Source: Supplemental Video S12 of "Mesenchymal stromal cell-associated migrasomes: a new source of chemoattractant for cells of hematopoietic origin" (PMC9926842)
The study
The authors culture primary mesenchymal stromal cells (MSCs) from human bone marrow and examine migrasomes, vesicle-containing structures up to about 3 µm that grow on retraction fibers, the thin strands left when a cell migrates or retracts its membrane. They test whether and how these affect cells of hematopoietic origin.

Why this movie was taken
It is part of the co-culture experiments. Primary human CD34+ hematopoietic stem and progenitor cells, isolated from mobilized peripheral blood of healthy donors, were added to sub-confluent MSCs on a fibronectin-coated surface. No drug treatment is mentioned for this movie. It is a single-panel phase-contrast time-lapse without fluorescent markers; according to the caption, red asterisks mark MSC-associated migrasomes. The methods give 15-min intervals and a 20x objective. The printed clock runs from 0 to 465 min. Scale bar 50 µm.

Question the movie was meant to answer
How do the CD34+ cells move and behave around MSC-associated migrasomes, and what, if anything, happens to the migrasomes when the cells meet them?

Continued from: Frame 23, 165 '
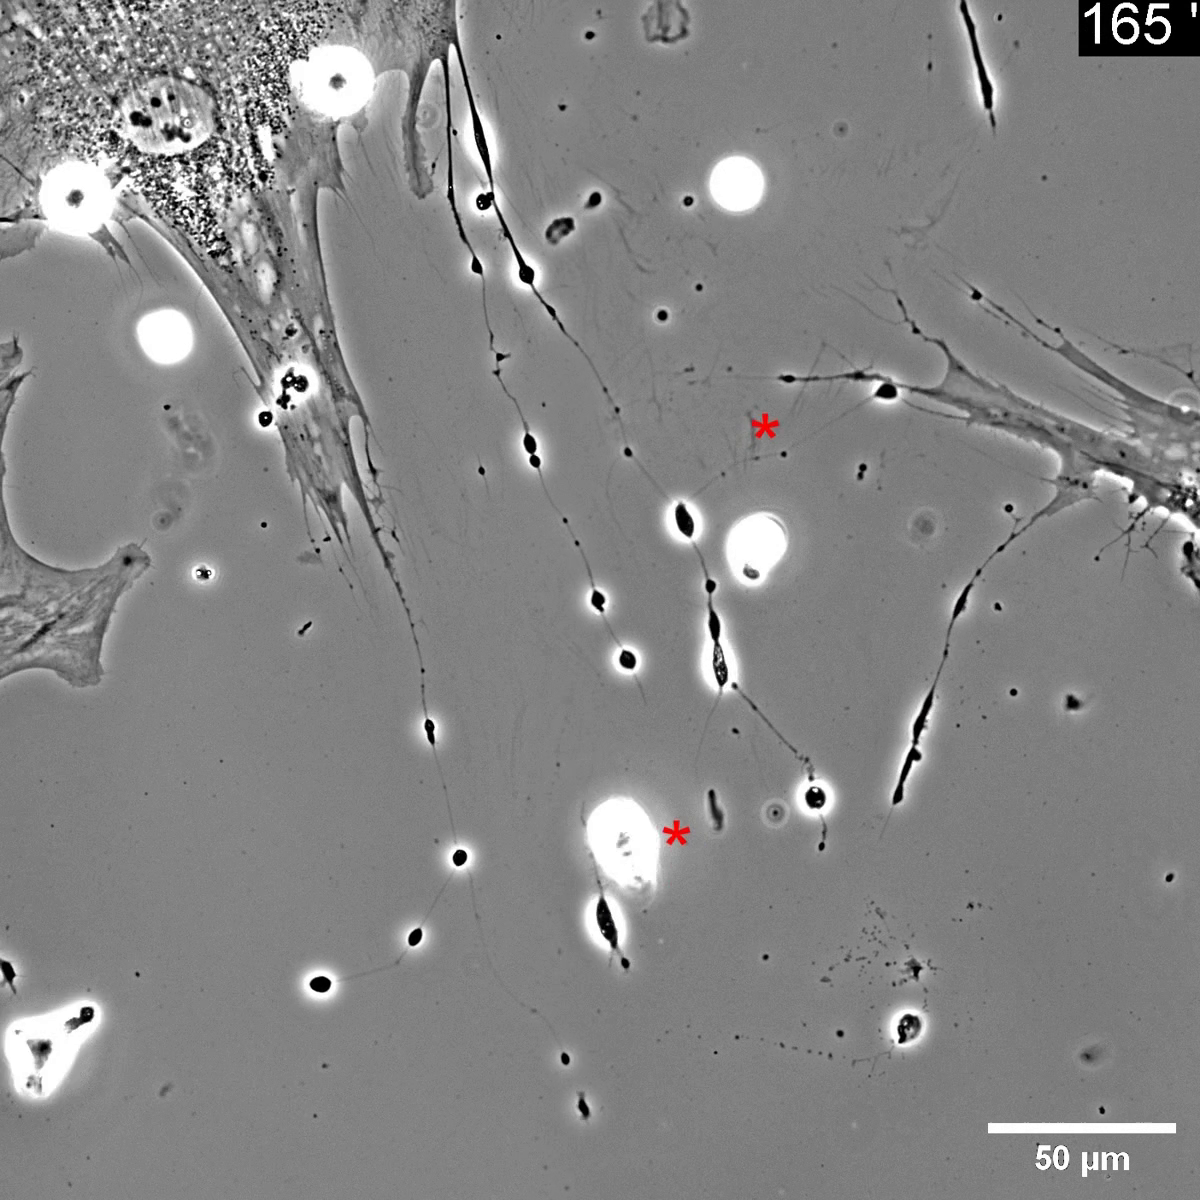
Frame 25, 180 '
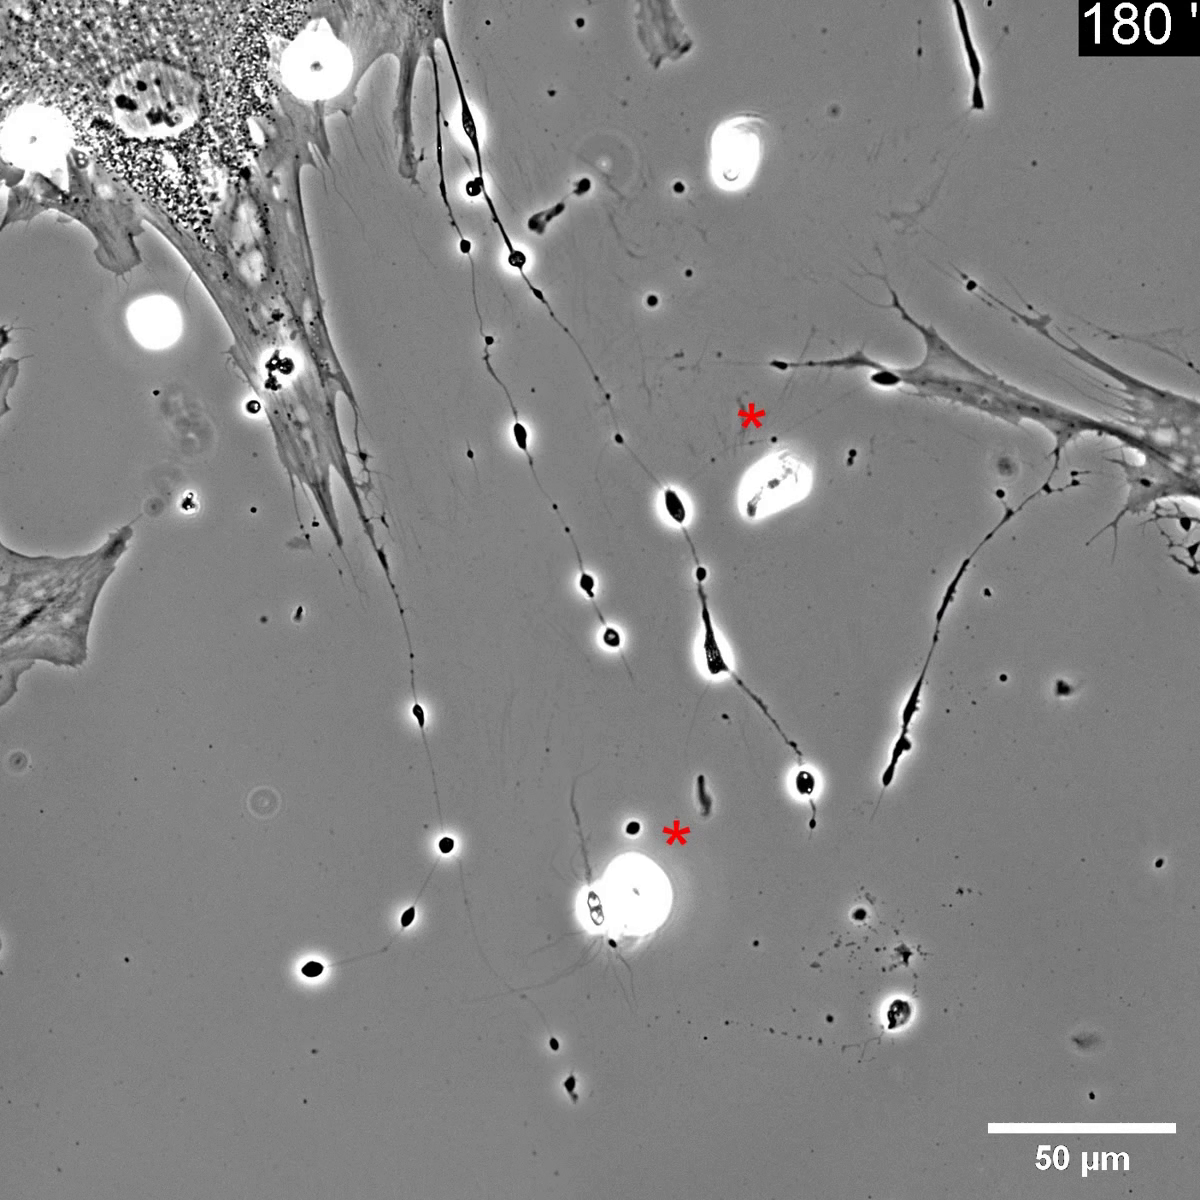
The progenitor's meeting with the isolated migrasome proves to be crawling over it rather than engulfment. The cell rounds up about 18 µm farther on, against the spindle fragment, and uncovers one compact dark body of unchanged size within about 1.5 µm of where the migrasome had been, so it was overlain and left on the substrate. The loose body drifting through this area probably continues independently, since a similar one now lies well beyond the cell. The fragment keeps its place but now looks shorter and paler inside, with fine filaments fanning out around it. These could be its own actin-rich extensions or membrane pulled by the progenitor, though the cell's halo also alters its apparent interior.

The other progenitor repolarises and crawls about 15 µm to the marked branch, whose small swellings remain visible just beyond its edge.

On the long strands, the paired swellings noted earlier now form one body, and two joined spindles become a single wedge. Both are consistent with merging driven by membrane tension, without visible progenitor contact.

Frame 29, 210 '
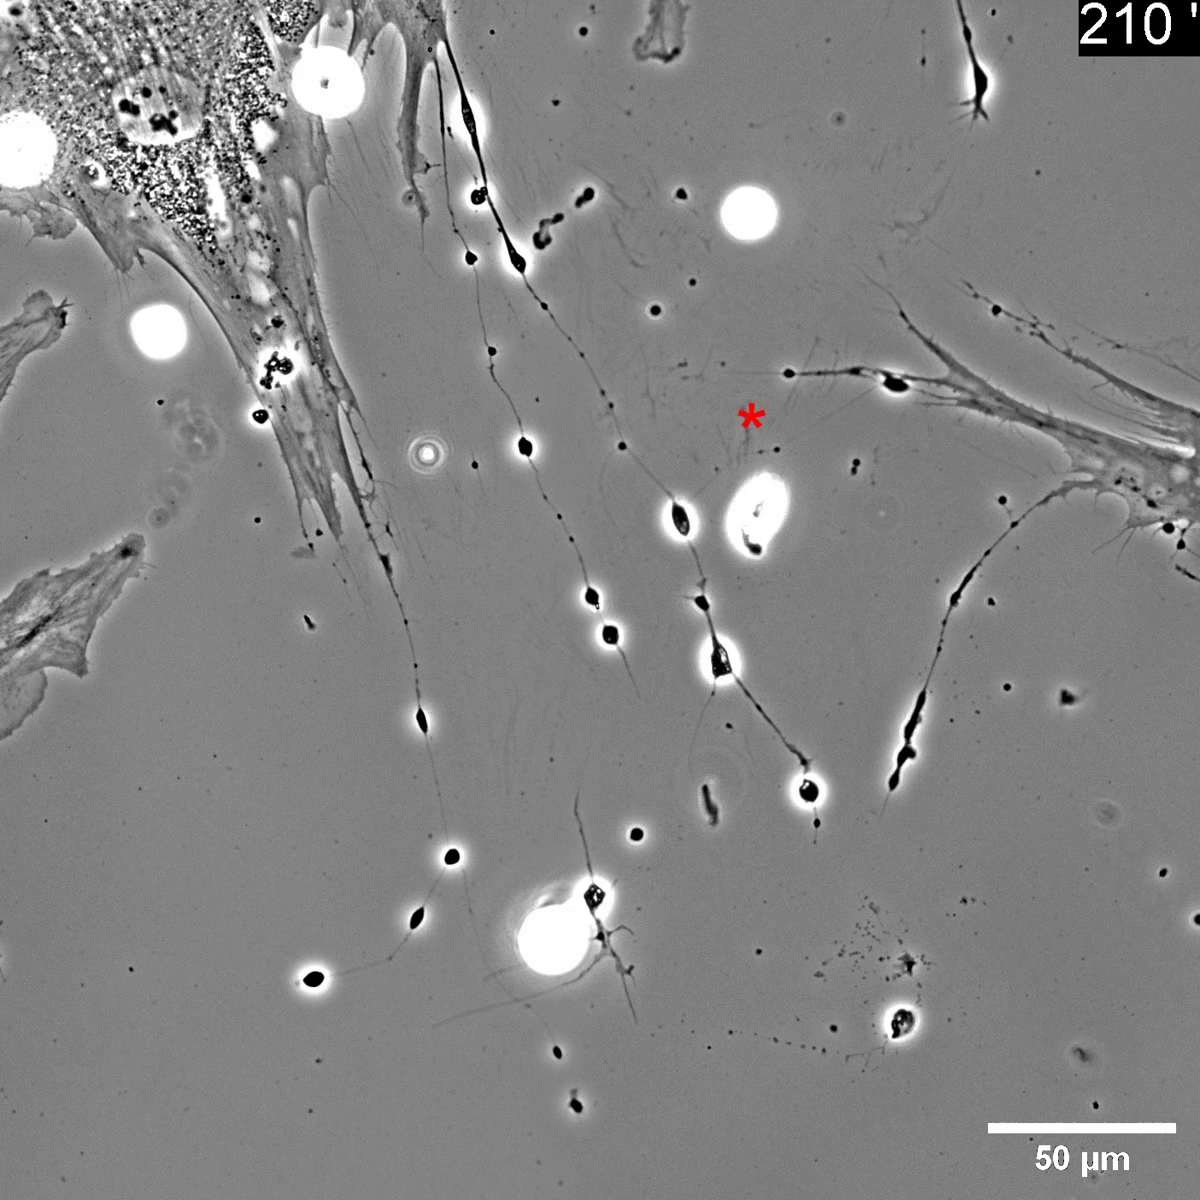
The progenitor stays engaged with the spindle fragment without visibly consuming it. It rests on one side at 195 min, then crosses to the other by 210 min, moving roughly 22 µm. The fragment is now dark, angular and internally textured again while the cell still abuts it, so its pallor did not mean lost material; a changing shape or thickness fits better than the halo alone. It has shifted only a few micrometres, while the filaments below it are thicker and branched. Traction from the progenitor or the fragment's own actin could explain this. The marked migrasome stays intact nearby.

At the marked branch, another progenitor covers the two outer swellings at 195 min and uncovers both by 210 min. The middle one has slid outward to about 4 µm from its neighbour, from about 6 µm at 180 min. It was already sliding before this contact, so membrane tension is likely and traction only possible. Dark material inside the cell comes and goes, so is poor evidence of ingestion.

Away from visible contact, the wedge compacts while the spiky swelling above approaches it, and two swellings on the neighbouring strand move closer. Probably one loose body drifts about 45 µm per 15 min with no cell touching it, again without progenitor transport.

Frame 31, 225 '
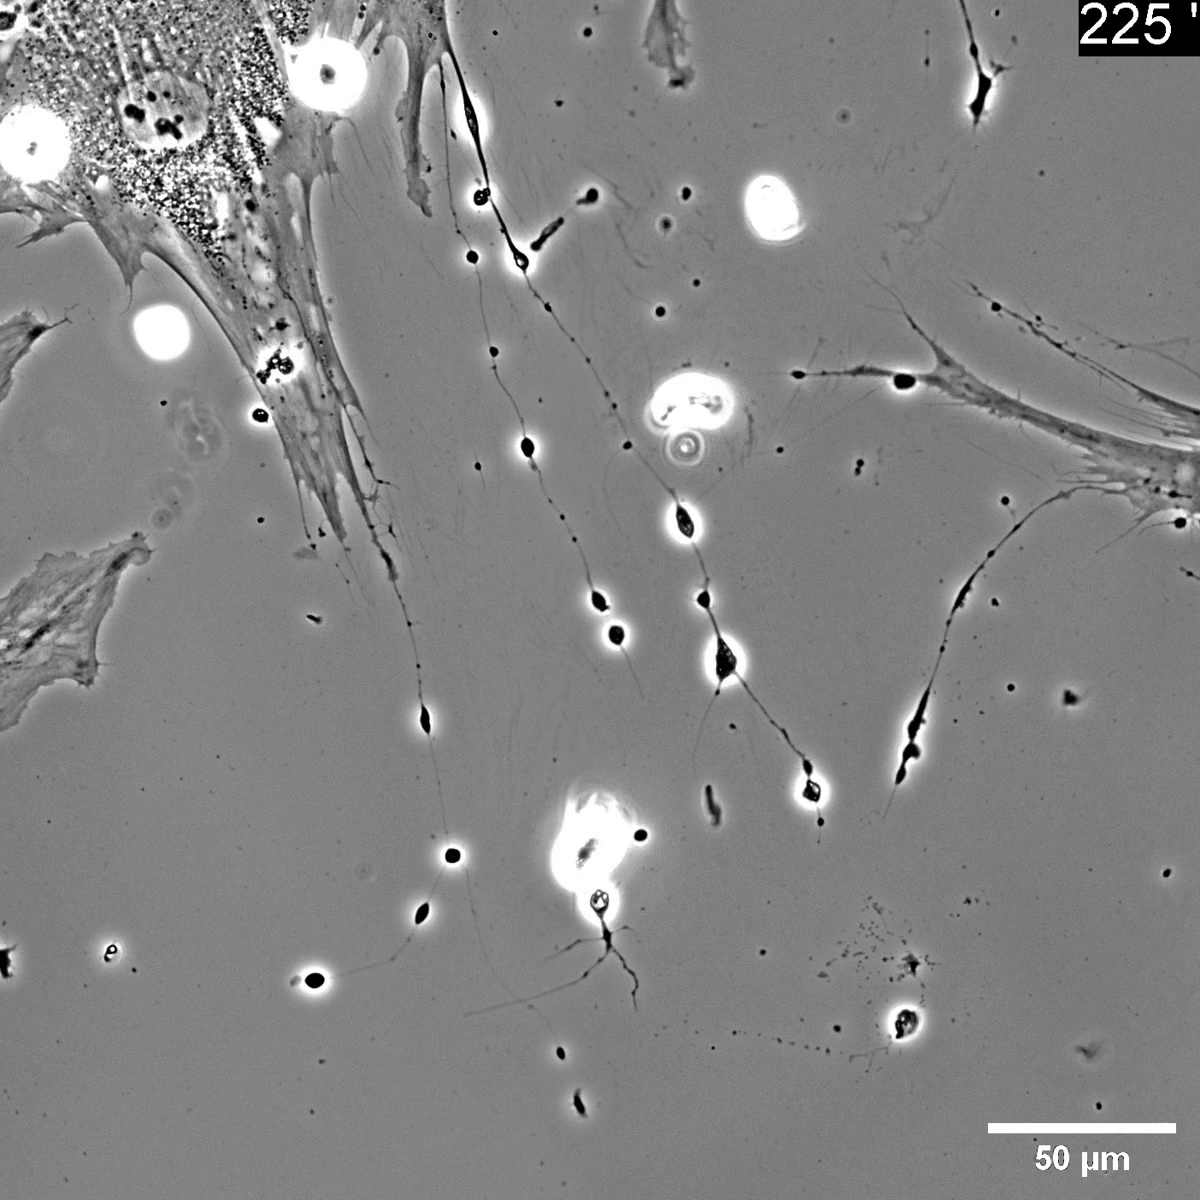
The progenitor at the spindle fragment has turned back onto the marked migrasome, and this second encounter again leaves that body in place. The cell crawls about 24 µm, spreading veil-like ruffles at its presumed front, probably actin-driven probing. The migrasome sits against its flank, dark and compact, neither displaced nor visibly engulfed. The cell's other end still touches the fragment, now a refractile bulb on a branched stalk. Pull from the departing cell could have drawn it out, but the fragment's own contraction remains possible.

The progenitor at the marked branch leaves, moving about 34 µm and broadening near the long strand. The branch's two outer swellings have become one: the middle one is gone, and the outer one has grown by roughly a quarter and darkened, about as expected if it took in its neighbour. Fusion therefore fits better than uptake by the departing cell, and small puncta are known to slide along retraction fibers and coalesce [PMC9950420]. The basal swelling persists. The ringed sphere beside the cell may be a uropod or a floating body.

Without visible contact, the long strand's spiky swelling smooths and a bead forms above the terminal swelling, as expected if tension keeps redistributing membrane.

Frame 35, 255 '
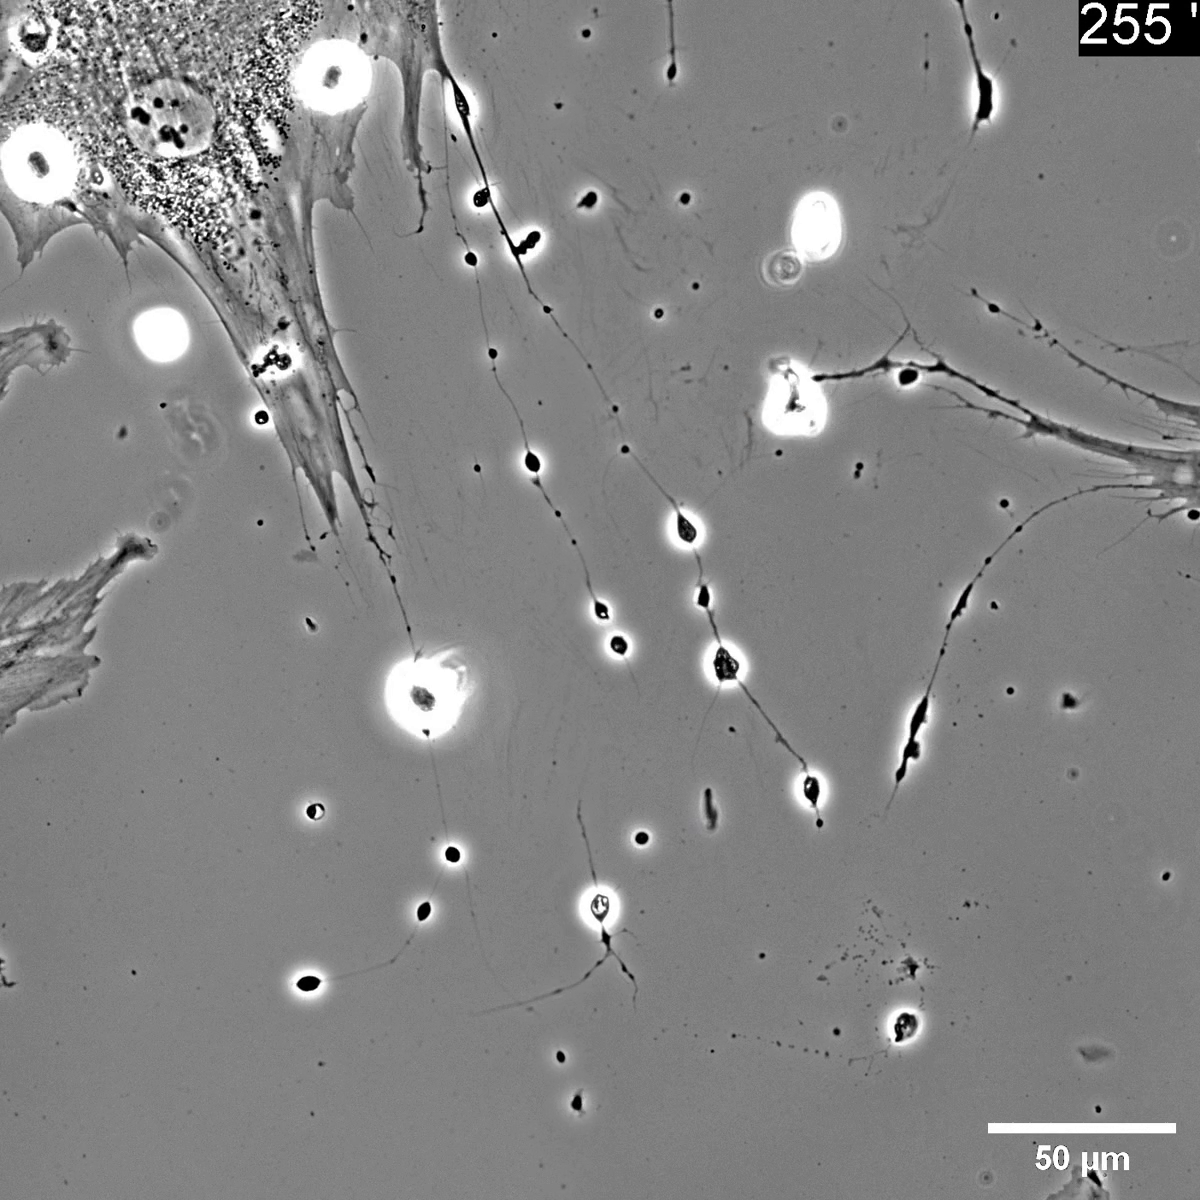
The progenitors keep changing stromal contacts, and the isolated migrasome survives its second encounter. The cell beside it rounds up and separates by 240 min, then crawls about 52 µm in 15 min to the larger MSC's fiber. It now covers most of the swelling there; a small dark tip still shows, so this is overlap, not uptake. A thin strand from the refractile fragment is exposed where the cell had rested. The cell may have pulled it out, though it may also have lain hidden beneath it.

The other progenitor turns away from the long strand, crawls about 41 µm back into the gap and rounds up by 240 min, then goes to the tip of the second MSC's process. Its body covers the terminal swelling, and whether the dark material within its outline lies inside or underneath is unclear. That process thins and splits, probably by MSC retraction. The ringed sphere seems to have moved off independently, favouring a floating body over a uropod.

Without progenitors nearby, the detached rod compacts against the long strand and the bead merges with the terminal swelling, so MSC membrane keeps remodelling.

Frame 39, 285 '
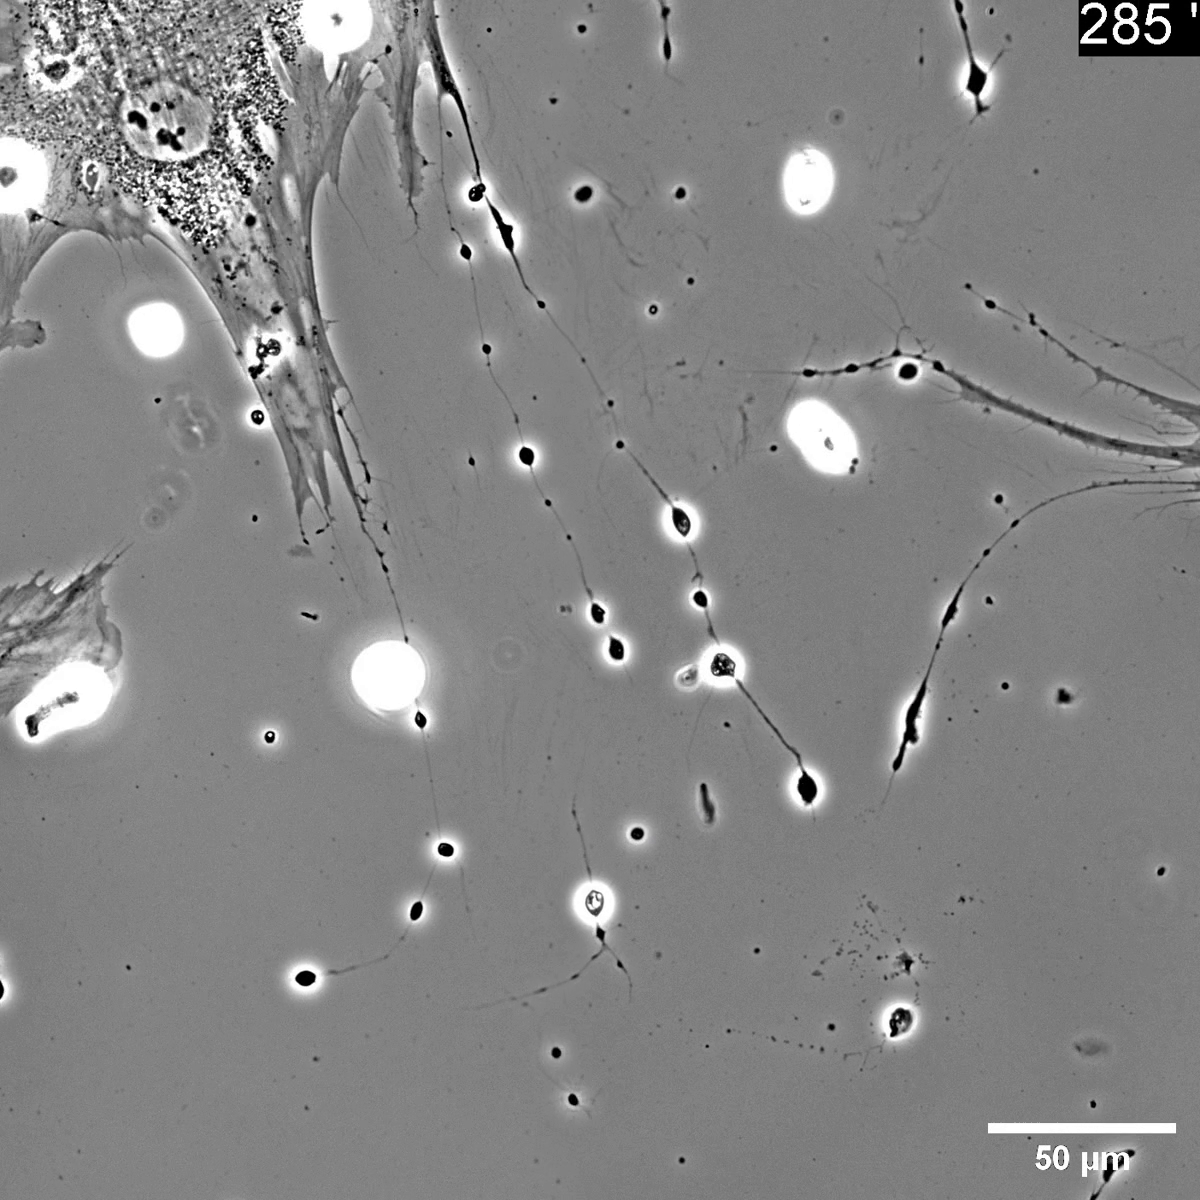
The progenitors' close contacts with both fiber-borne swellings end with those structures still in place. The cell over the larger MSC's swelling shifts aside by 270 min and then rounds up, exposing an intact, diamond-shaped body still tethered to its fiber. This makes whole engulfment of that swelling unlikely. The other progenitor crawls about 18 µm off the second MSC's process, leaving a beaded tip. That tip is thinner than before, so loss of a small piece remains possible, but MSC retraction could also explain it. The same cell passes over a pair of loose particles, which reappear at its edge near where they lay.

Another progenitor now sits at a neighbouring stromal lamella, with a dark rod in its outline whose origin is unclear. The larger MSC's margin draws into a smooth concave arc, consistent with actomyosin tension.

Without visible progenitor contact, the compacted rod merges into the long strand as a spindle, and the terminal swelling absorbs its bead. The isolated migrasome is unchanged.

